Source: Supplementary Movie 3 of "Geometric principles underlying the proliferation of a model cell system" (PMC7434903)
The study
The authors grow Bacillus subtilis L-forms (variants without a cell wall, which do not need the FtsZ division machinery) in agarose microfluidic channels of different widths, and examine growth, chromosome arrangement and division.

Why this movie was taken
It is an example from the wide-channel chip (No. 7), for comparison with channels close to the width of normal walled cells (about 0.85 µm). The cell followed is strain 4739 (LR2 ΩamyE::neo hbsU-gfp), in a channel 2.0 µm wide; channels are about 1.6 µm high. Left: bright field. Right: HU-GFP, a fluorescent fusion to a DNA-binding protein, showing the nucleoids (chromosomal DNA) in white. Fresh medium flows through the device; time-lapses were run at 32 °C unless stated otherwise. 5 min between frames, 63 frames, no printed clock. The legend gives a 5 µm scale bar, but none is visible in the first and last frames.

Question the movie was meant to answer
How does an L-form grow in a wide channel, does it divide there, and how is its DNA arranged over time?

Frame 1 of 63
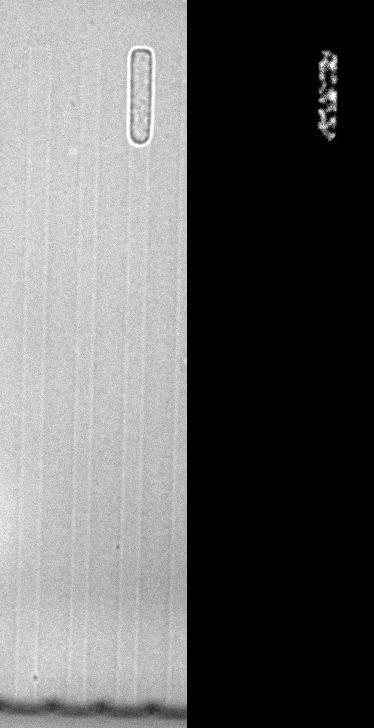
This Bacillus subtilis L-form lives without a peptidoglycan wall, so only its membrane encloses the cytoplasm, and a soft agarose channel imposes the rod shape that a wall would normally provide. In other work, L-forms proliferate without FtsZ: excess membrane synthesis raises surface area relative to volume until the cell deforms and pinches off progeny, usually irregularly. Chromosomes keep replicating meanwhile, and HU-GFP, bound along the DNA, reports where the nucleoids lie. In a channel near normal cell width, nucleoids can be forced into single file; at 2.0 µm they have room to lie side by side. The experiment asks whether this wider confinement still permits division and orderly DNA segregation, while medium flows past, presumably at the channel's far, open end.

At the start, one cell sits at what looks like the closed end, filling the channel's width and extending roughly five times that width, with smooth sides, rounded ends and no constriction. It is already polyploid, probably: HU-GFP marks many irregular, partly connected clumps along its whole length, several offset toward opposite sides rather than forming one row. Touching nucleoids cannot be counted reliably here. The rest of the channel is empty, leaving space for growth.

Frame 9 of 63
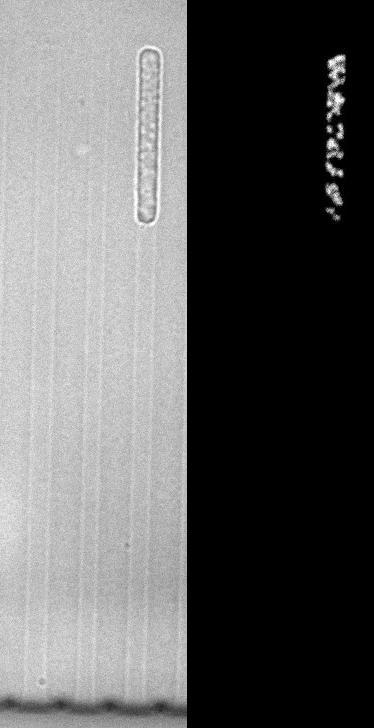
The L-form is growing quickly along the channel without dividing. In 40 minutes it lengthens about 1.8- to 1.9-fold while its width stays set by the channel, a doubling time of roughly 45 minutes if growth is exponential. Its inner end stays put, so all the added length pushes the other end toward the channel's open side. New membrane and cytoplasm are probably added along much of the cell. In a cylinder of fixed width, surface and volume both rise nearly in proportion to length, so any excess membrane may be too small to deform it; the sides remain smooth and unconstricted.

The chromosomes spread with the cell: HU-GFP still reaches nearly end to end, consistent with continued replication. The clumps remain irregular and staggered from side to side, with clearer gaps toward the advancing end, where a small nucleoid mass separates, briefly curving along the pole. These gaps show DNA spacing, not division, since the cell outline is continuous across them.

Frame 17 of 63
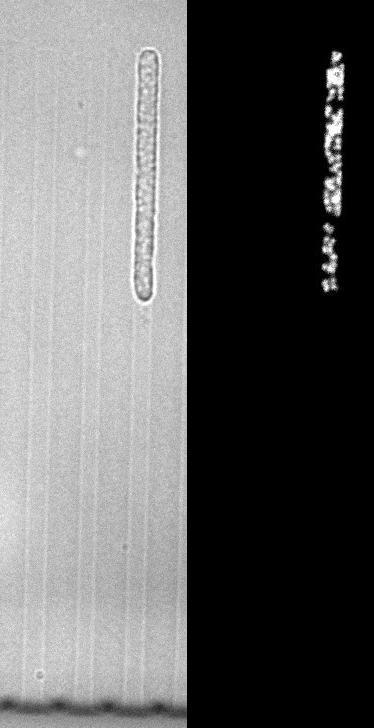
The L-form keeps elongating as one undivided cell, but more slowly relative to its size: it lengthens about 1.45-fold in 40 minutes, a doubling time near 75 minutes, so the earlier 45-minute rate was not sustained. The tip gains almost exactly as much length as in the previous 40 minutes, a little slowly at first and faster toward the end, while the inner end stays anchored. Growth has so far been closer to linear than exponential, which is not what synthesis spread along the whole body at a constant rate per length would give. A restricted growing region, limited supply or drag on the agarose could each cap the advance.

By the end, the outer third looks slightly slimmer than the rest, with shallow edge irregularities behind the rounded tip. This may be a first sign of membrane excess over volume, or simply a soft cell fitting a narrower stretch of agarose. The outline stays continuous, so this is not division.

The nucleoids rearrange too. HU-GFP fills most of the cell with dense, branching clumps across its width, but beyond a clear gap it forms a thinner, staggered string in the slimmer part, suggesting that local width limits side-by-side packing. The brighter clumps fit continued replication, although display saturation prevents measuring DNA content.

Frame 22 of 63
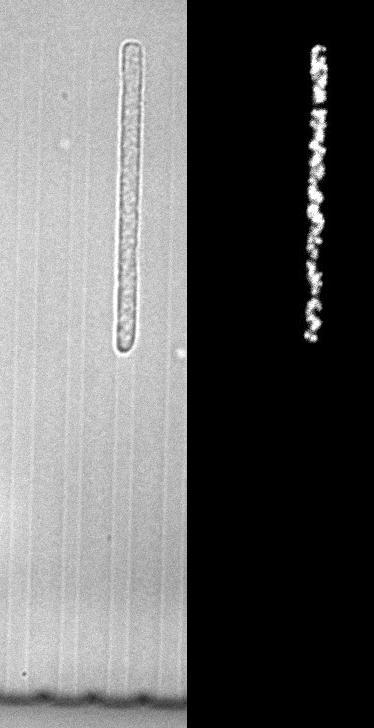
The L-form is still one undivided cell, about 1.2-fold longer after 25 minutes. That gives a doubling time of roughly 80 minutes, close to the previous estimate. Its inner end remains in place while the free end advances unevenly, with a small apparent pullback before the last advance. Shallow indentations appear along the sides midway through and then smooth out, and the slimmer outer part fills to nearly the same width as the rest. A wall-less membrane can probably deform and relax like this as cytoplasm redistributes; slight focus changes may exaggerate it. The earlier slimness was therefore not a stable step toward division or a fixed narrow stretch of channel.

The nucleoids also remain mobile: the clear gap in HU-GFP closes, while a narrow one opens nearer the inner end. HU-GFP now forms a more even, zigzagging chain along the cell. Continued replication and spreading into the added length would fit this, but gaps that shift this easily do not mark lasting chromosome segregation.

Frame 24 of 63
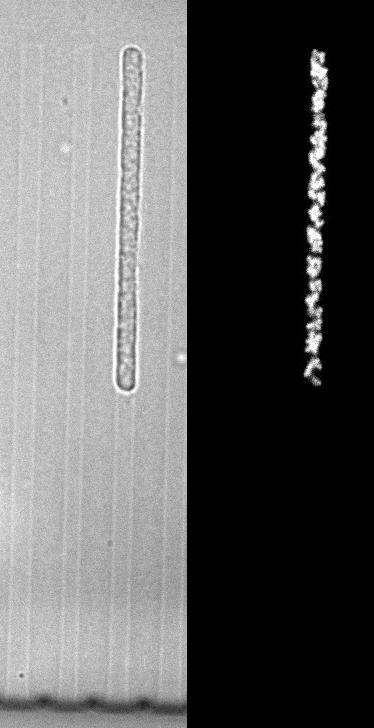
The L-form stays a single undivided cell and lengthens about 1.1-fold in 10 minutes. Roughly twice as much of that gain comes in the first five minutes as in the second. The implied doubling time, about 65 to 70 minutes, is too short a sample to show faster growth than before. The stop-and-go advance more likely reflects a soft, wall-less cell sliding and relaxing against agarose than real swings in synthesis.

The outer half narrows slightly midway, and shallow side irregularities remain at the end, but no constriction deepens.

The nucleoids rearrange within minutes. The HU-GFP gap near the inner end persists at first, then closes. In the outer half, where the cell slims, the DNA briefly forms small, separate clumps, then spreads back across the width as a zigzag. The last nucleoid mass curves like a hook at the advancing pole. Cytoplasmic movement and crowding, alongside continued replication, could produce this reshuffling; no gap has yet become a site of division.

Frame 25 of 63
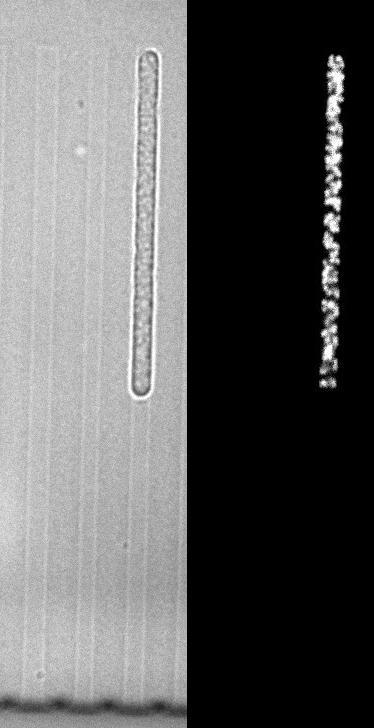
The L-form barely lengthens in these five minutes. The whole field shifts, channels included, but measured from end to end the cell gains only about 1%, where the recent average rate would give roughly 4 to 5%. One interval is too short to mean that synthesis stopped. The cell's sides are smoother than before, so new volume may have gone into filling shallow indentations rather than pushing the tip forward. Friction against the agarose could also hold the tip briefly. Either fits the stop-and-go advance seen earlier, and the outline still shows no constriction.

The nucleoids reorganise without the cell elongating, so this reshuffling does not depend on immediate lengthening. The hooked HU-GFP mass at the advancing pole becomes two small clumps side by side, a packing that the channel's width allows. Elsewhere the zigzag breaks and reconnects at new places, consistent with mobile, crowded chromosomes rather than fixed, segregated units.

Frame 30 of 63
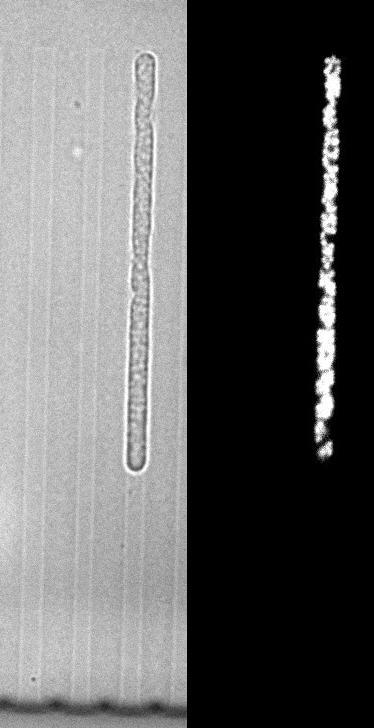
The L-form resumes elongation after its pause, still as one cell, and its side wall now begins to undulate persistently. It lengthens about 1.2-fold in 25 minutes, a doubling time near 90 minutes, with most of the gain early and slower advance later. Shallow indentations appear near the inner end and around mid-length, then deepen over several frames instead of smoothing out, while the outer part stays full width and smooth. Since the inner half slims as the cell lengthens, volume probably rises less than length does. That would fit membrane surface outpacing volume, so the earlier idea that the excess is too small to deform the cell now looks weaker. Uneven drag along the agarose could contribute. No indentation crosses the cell.

HU-GFP follows the shape: it thins where the mid-cell narrows, and fills the outer part with broad, bright masses, ending in small clumps near the advancing pole. Local width probably governs nucleoid packing. The brighter signal is partly saturated, so it cannot show how much DNA was added.

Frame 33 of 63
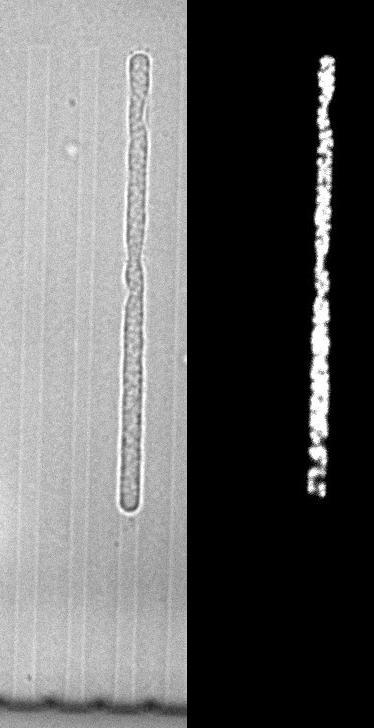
The L-form keeps elongating as one cell while its waists deepen. It lengthens about 1.1-fold in 15 minutes, a doubling time near 110 minutes, but each five-minute gain exceeds the last, so the tip is recovering speed from a slow start. The indentation near the inner end cuts further in from one side, and the mid-cell region becomes a short bulge flanked by narrowings. These deformations have now persisted and sharpened, which supports membrane surface outpacing volume. Some cytoplasm may also be shifting from the thinning waists toward the advancing end, adding to the tip's advance; drag along the agarose remains possible. Neither waist closes.

HU-GFP narrows at both waists yet still runs through them, so chromosomes have not been partitioned there. The outer half stays packed across its width, while small nucleoid masses at the advancing pole rearrange from staggered clumps into side-by-side, partly joined ones. This wide pole still permits such packing, and shape change is proceeding without matching DNA gaps.

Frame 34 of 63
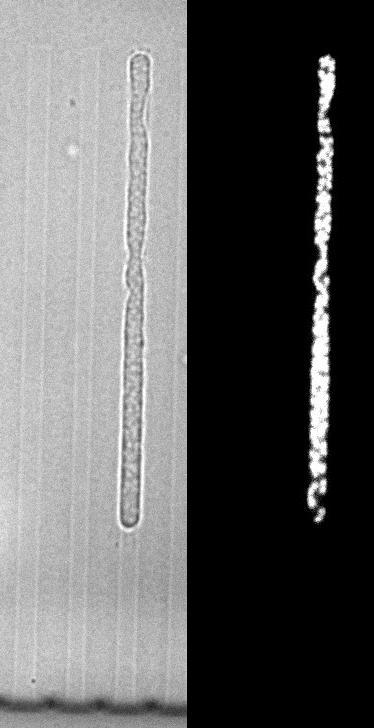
The L-form keeps elongating as one undivided cell, by about 3 to 4% in five minutes, close to its recent rate. Nearly all the gain lies beyond the mid-cell bulge: the waists stay put relative to the anchored inner end, while the outer half lengthens by roughly 7% at nearly full channel width. Growth spread evenly along the body should carry the waists outward, so that earlier idea does not fit this interval. Cytoplasm may be moving through the open waists into the outer half, or friction may pin the deformed inner half to the agarose while synthesis continues. No waist closes.

The nucleoids follow this shape. HU-GFP thins to a winding strand through the mid-cell bulge and breaks into small clumps near the inner waist, but remains densely packed farther out. At the advancing pole, the side-by-side masses become a curved strand along one side and a separate clump nearer the tip, probably as DNA redistributes into the new space. This gap has no matching constriction.

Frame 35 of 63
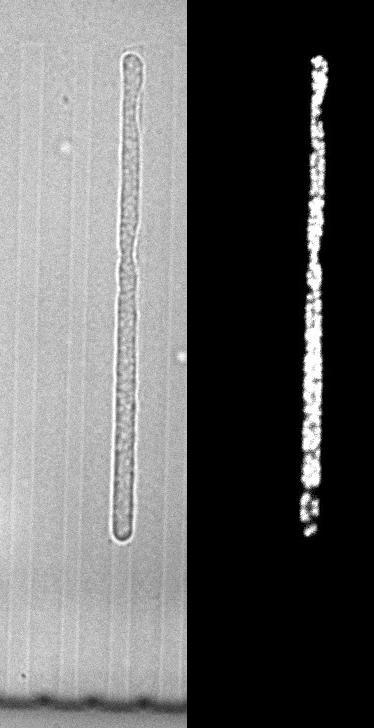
The L-form keeps elongating as one undivided cell, by about 3% in five minutes, while its mid-cell deformation eases on one side only. The outer flank of the bulge widens again and the bulge flattens into a gentle offset, but the main mid-cell neck on its inner side stays at roughly half the channel width. Near the inner end, the sharp indentation spreads into a longer, more gradual taper without becoming shallower. Parts of the outline can therefore relax within minutes, probably as cytoplasm moves and local excess membrane spreads along the cell, yet the narrowest necks persist.

The mid-cell neck stays the same distance from the inner end while nearly all the gain again lies beyond it. The inner half also looks slightly slimmer, which would fit outward flow through the open neck; one interval cannot exclude that friction pins it.

The nucleoids refill the flattened bulge: the winding HU-GFP strand becomes a broader, compact mass, with DNA still running through the neck. Near the advancing pole, the curved strand becomes small paired clumps, separated from the dense DNA by a slim gap. The outline remains full width there, so this gap still marks rearrangement, not division.

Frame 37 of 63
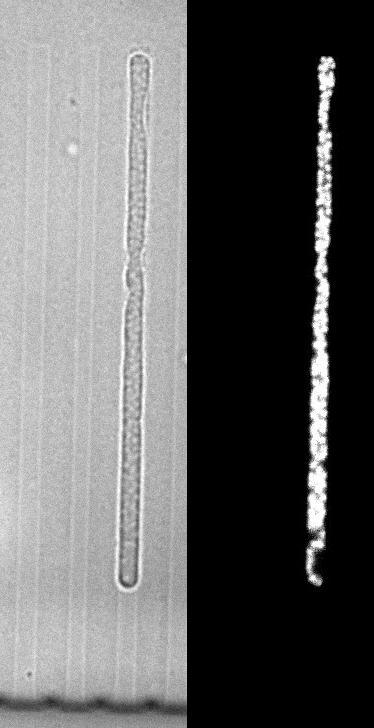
The L-form speeds up, lengthening about 10% in 10 minutes, split fairly evenly between the two intervals, for a doubling time near 73 minutes. It is still one cell. The main mid-cell neck stays as narrow as before, while the outer neck of the bulge, which had eased, tightens again and the short segment between them bulges to one side. Both necks keep nearly the same distance from the anchored inner end, so that region may be predisposed to deform, through local excess membrane or its contact with the agarose.

Almost all the added length again lies beyond the waists. The inner half neither lengthens much nor obviously shrinks, so it may be exporting newly made cytoplasm through the open neck, or growing little while the outer half supplies most growth.

HU-GFP runs as a thin, winding strand through the waists, so chromosomes still bridge the potential division site. At the advancing pole, the separate clumps become a hooked strand along one side, reconnected to the dense DNA, confirming that the earlier gap was temporary.

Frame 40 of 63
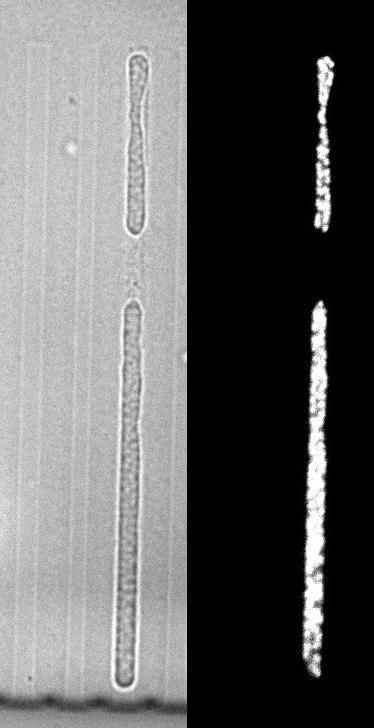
The L-form has divided. The break comes at the persistently narrowed mid-cell region, as its two necks and the short bulge between them give way. Over 10 minutes the cell lengthens about 5% per five minutes, still joined through a slim neck. During that time the inner half stays the same length but slims by about 13% and loses roughly 15% of its HU-GFP signal, while the outer half gains in both, so cytoplasm and DNA are probably moving outward through the open neck. Within the next five minutes the cell becomes two with rounded facing ends, the outer roughly twice as long as the inner. This shows that a 2.0 µm channel permits division, though unequal and late.

HU-GFP still crossed the neck five minutes before separation, so no visible DNA gap preceded it. Now each daughter holds many nucleoids and the space between has none. The DNA probably retracted with the recoiling ends: total HU-GFP does not fall, as far as saturation allows. A small segment may still have burst, since faint material remains in the gap and the daughters' summed length falls about 4% just as the outer tip jumps faster toward the channel mouth. Recoil, sliding and tension release could all contribute.

The inner daughter's waist near its anchored end deepens, thinning its DNA, but stays open.

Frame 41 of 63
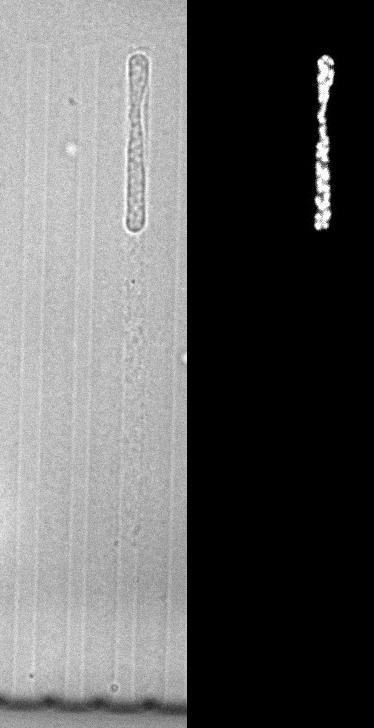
The outer daughter leaves the channel within five minutes of separating: its outline and all of its HU-GFP disappear, leaving the inner daughter alone. It most likely escaped into the flowing medium. Its free end already lay less than 2 µm from the mouth, nothing tied it to the anchored inner end once the neck broke, and the study describes daughter cells escaping from the channel in this movie. Faint granular material now lies along much of the stretch it occupied, but that need not mean lysis: in the study's movie of a 1.8 µm channel, a daughter that slides toward the mouth intact leaves a similar faint trail. The exit itself falls between frames, so rupture is not strictly excluded, and the fate of this daughter is unknown.

The inner daughter stays sealed and nearly the same length, and begins to regain width, as expected once the pull or outflow through the neck has stopped. Its waist remains open with a thin DNA strand through it, while the nucleoids toward the new pole resolve into more distinct clumps, some side by side.

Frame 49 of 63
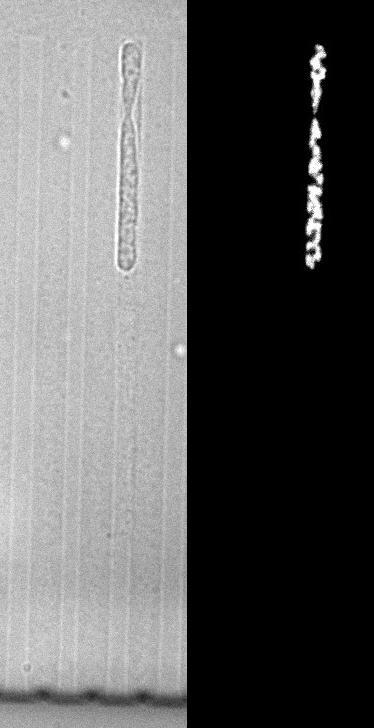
The surviving inner daughter resumes growth and starts to pinch at the waist it carried through the first separation. It lengthens about 1.28-fold in 40 minutes, a fairly steady doubling time near 110 minutes, so its membrane must have resealed well enough to keep the cell viable. This region barely lengthened while joined to the outer half; its growth now favours the earlier idea that it was exporting cytoplasm through the neck, although release from tension or drag could also explain it.

The waist tightens to a very narrow neck, while most added length appears beyond it. Excess membrane probably keeps driving the constriction, though agarose contact may help fix its site. HU-GFP tapers toward the neck from both sides and is now reduced to a faint point, suggesting that constriction squeezes the DNA aside rather than waiting for an ordered gap. Small gaps just beyond the waist opened and closed beforehand. Elsewhere nucleoids zigzag across the width. Separation is not yet visible.

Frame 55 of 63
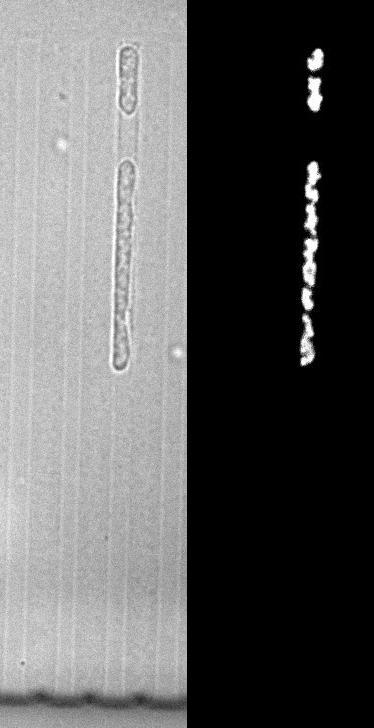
The inner daughter divides at its neck within the first five minutes, and this time both products survive. Their facing ends are rounded, no debris lies between them, and both keep their outlines and HU-GFP for the next 25 minutes, so a 2.0 µm channel does permit division with both daughters intact. Their summed length again dips by about 3%, so the similar dip at the first separation is weak evidence for bursting. The split is unequal, with the outer daughter about 2.5 times longer.

The outer daughter then lengthens about 1.34-fold, fastest in the last 10 minutes, when it slims and slides toward the mouth, widening the gap. Part of that lengthening is therefore probably reshaping. Such sliding makes expulsion of the lost daughter more plausible. The inner one lengthens only about 7%.

HU-GFP in the inner daughter resolves into two masses with a clear gap between them over the last 10 to 15 minutes. In the slimming outer daughter, its packed zigzag stretches toward single file, and a DNA gap appears close to a new shallow waist near the advancing pole.

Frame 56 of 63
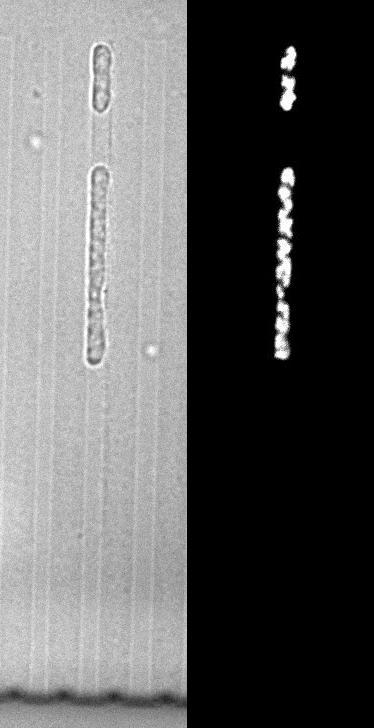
The outer daughter relaxes back into a shorter, fuller rod rather than growing. It shortens by about 5% while regaining width, mainly because its inward-facing end draws away from its sister, widening the empty stretch between them; its leading tip barely moves relative to the channel. Such shortening with broadening fits cytoplasm redistributing inside a soft membrane at roughly constant volume, and supports the idea that part of the preceding lengthening was reshaping. A small volume loss cannot be excluded. The slim neck near the leading pole becomes a shallower indentation, now slightly closer to the cell's middle, so it has not progressed toward division.

The nucleoids repack with it. HU-GFP beyond the neck changes from a tapered strand to broader clumps, while a small clump occupies the indented region where DNA had been sparse. A compact mass separates at the inward-facing pole. The inner daughter hardly changes and keeps its two nucleoid masses.

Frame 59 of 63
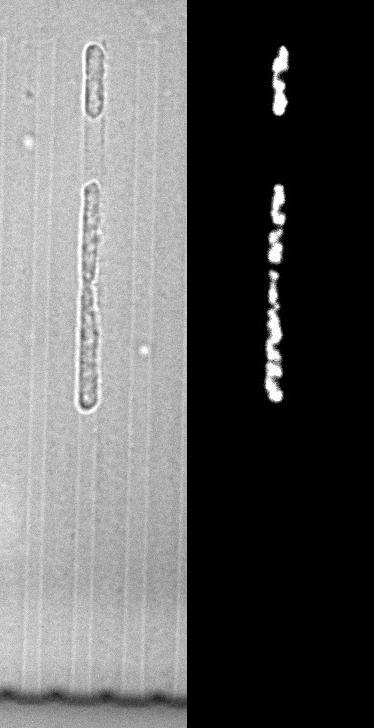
The outer daughter elongates again while sliding bodily toward the mouth, as one cell. It gains about 16% in 15 minutes, but unevenly: roughly 8%, then almost nothing while the whole cell slides, then 6 to 7%. Its waist is not carried along: the narrowest point shifts about 1.5 µm toward the inner end during the first 10 minutes, then holds its place in the channel as it tightens. The part inward of it shortens by about a quarter while the part beyond nearly doubles, so cytoplasm is probably passing outward through the open waist. A constriction that moves against the cell's own slide and then stays put is not tied to one patch of membrane. Local agarose contact may help set it once it settles, although excess membrane may still feed it.

DNA goes through too: HU-GFP forms a thin, beaded strand at and just beyond the waist. A clear gap appears near it, partly fills, and ends just inward of it, so DNA separation is not settled.

The inner daughter lengthens steadily by about 10%, a doubling time near 110 minutes. Its nucleoid masses now rejoin by a narrow bridge.

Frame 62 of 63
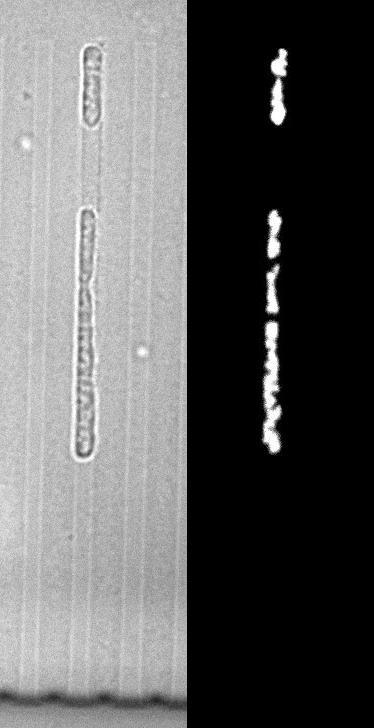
The outer daughter keeps sliding toward the mouth as it lengthens by about 9%, close to its sister's gain of roughly 10%; this gives both a doubling time near 110 minutes, although slimming may add to the outer cell's length. The waist again holds its place in the channel: the part inward of it shortens by over a quarter while the part beyond grows by more than a third. Cell contents and membrane therefore pass through a constriction that is probably set partly by agarose contact, and it does not close.

The DNA gap is carried with the cell. In HU-GFP, the gap that lay just inward of the waist crosses it and ends well beyond, while a second gap approaches from behind. The nucleoid stretch between them now spans the waist, pinched to an hourglass. Persistent DNA gaps and the constriction are thus positioned independently here.

In the inner daughter, the bridge breaks and the nucleoids regroup into two masses, without any clear constriction between them.

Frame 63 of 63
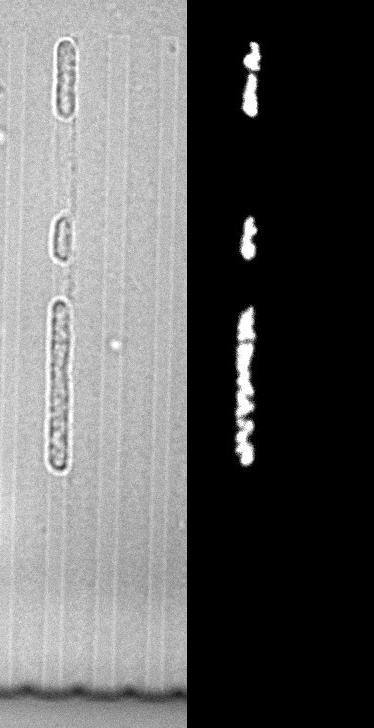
The outer daughter divides at its waist, so three cells occupy the channel. The break lies where the waist had held its place, consistent with agarose contact helping set the site. Both new cells keep rounded outlines and HU-GFP, although their later survival is not recorded. The split is again unequal, with the leading cell over three times longer, and it slides toward the mouth, opening space between them. Their summed length falls by about 10%, probably because the slim neck region recoils into fuller cells; small volume loss is possible.

This time the DNA was already separated. The HU-GFP gap approaching the waist appears to become the division site, leaving one mass in the short cell and the former hourglass, now tapered, in the longer one. The earlier claim that gap and constriction were independent needs softening: sliding may have aligned them by chance. The other gap narrows without dividing the cell, and the inner daughter barely changes.

Overall, this wide channel permits late, irregular, unequal division with loosely ordered chromosomes.

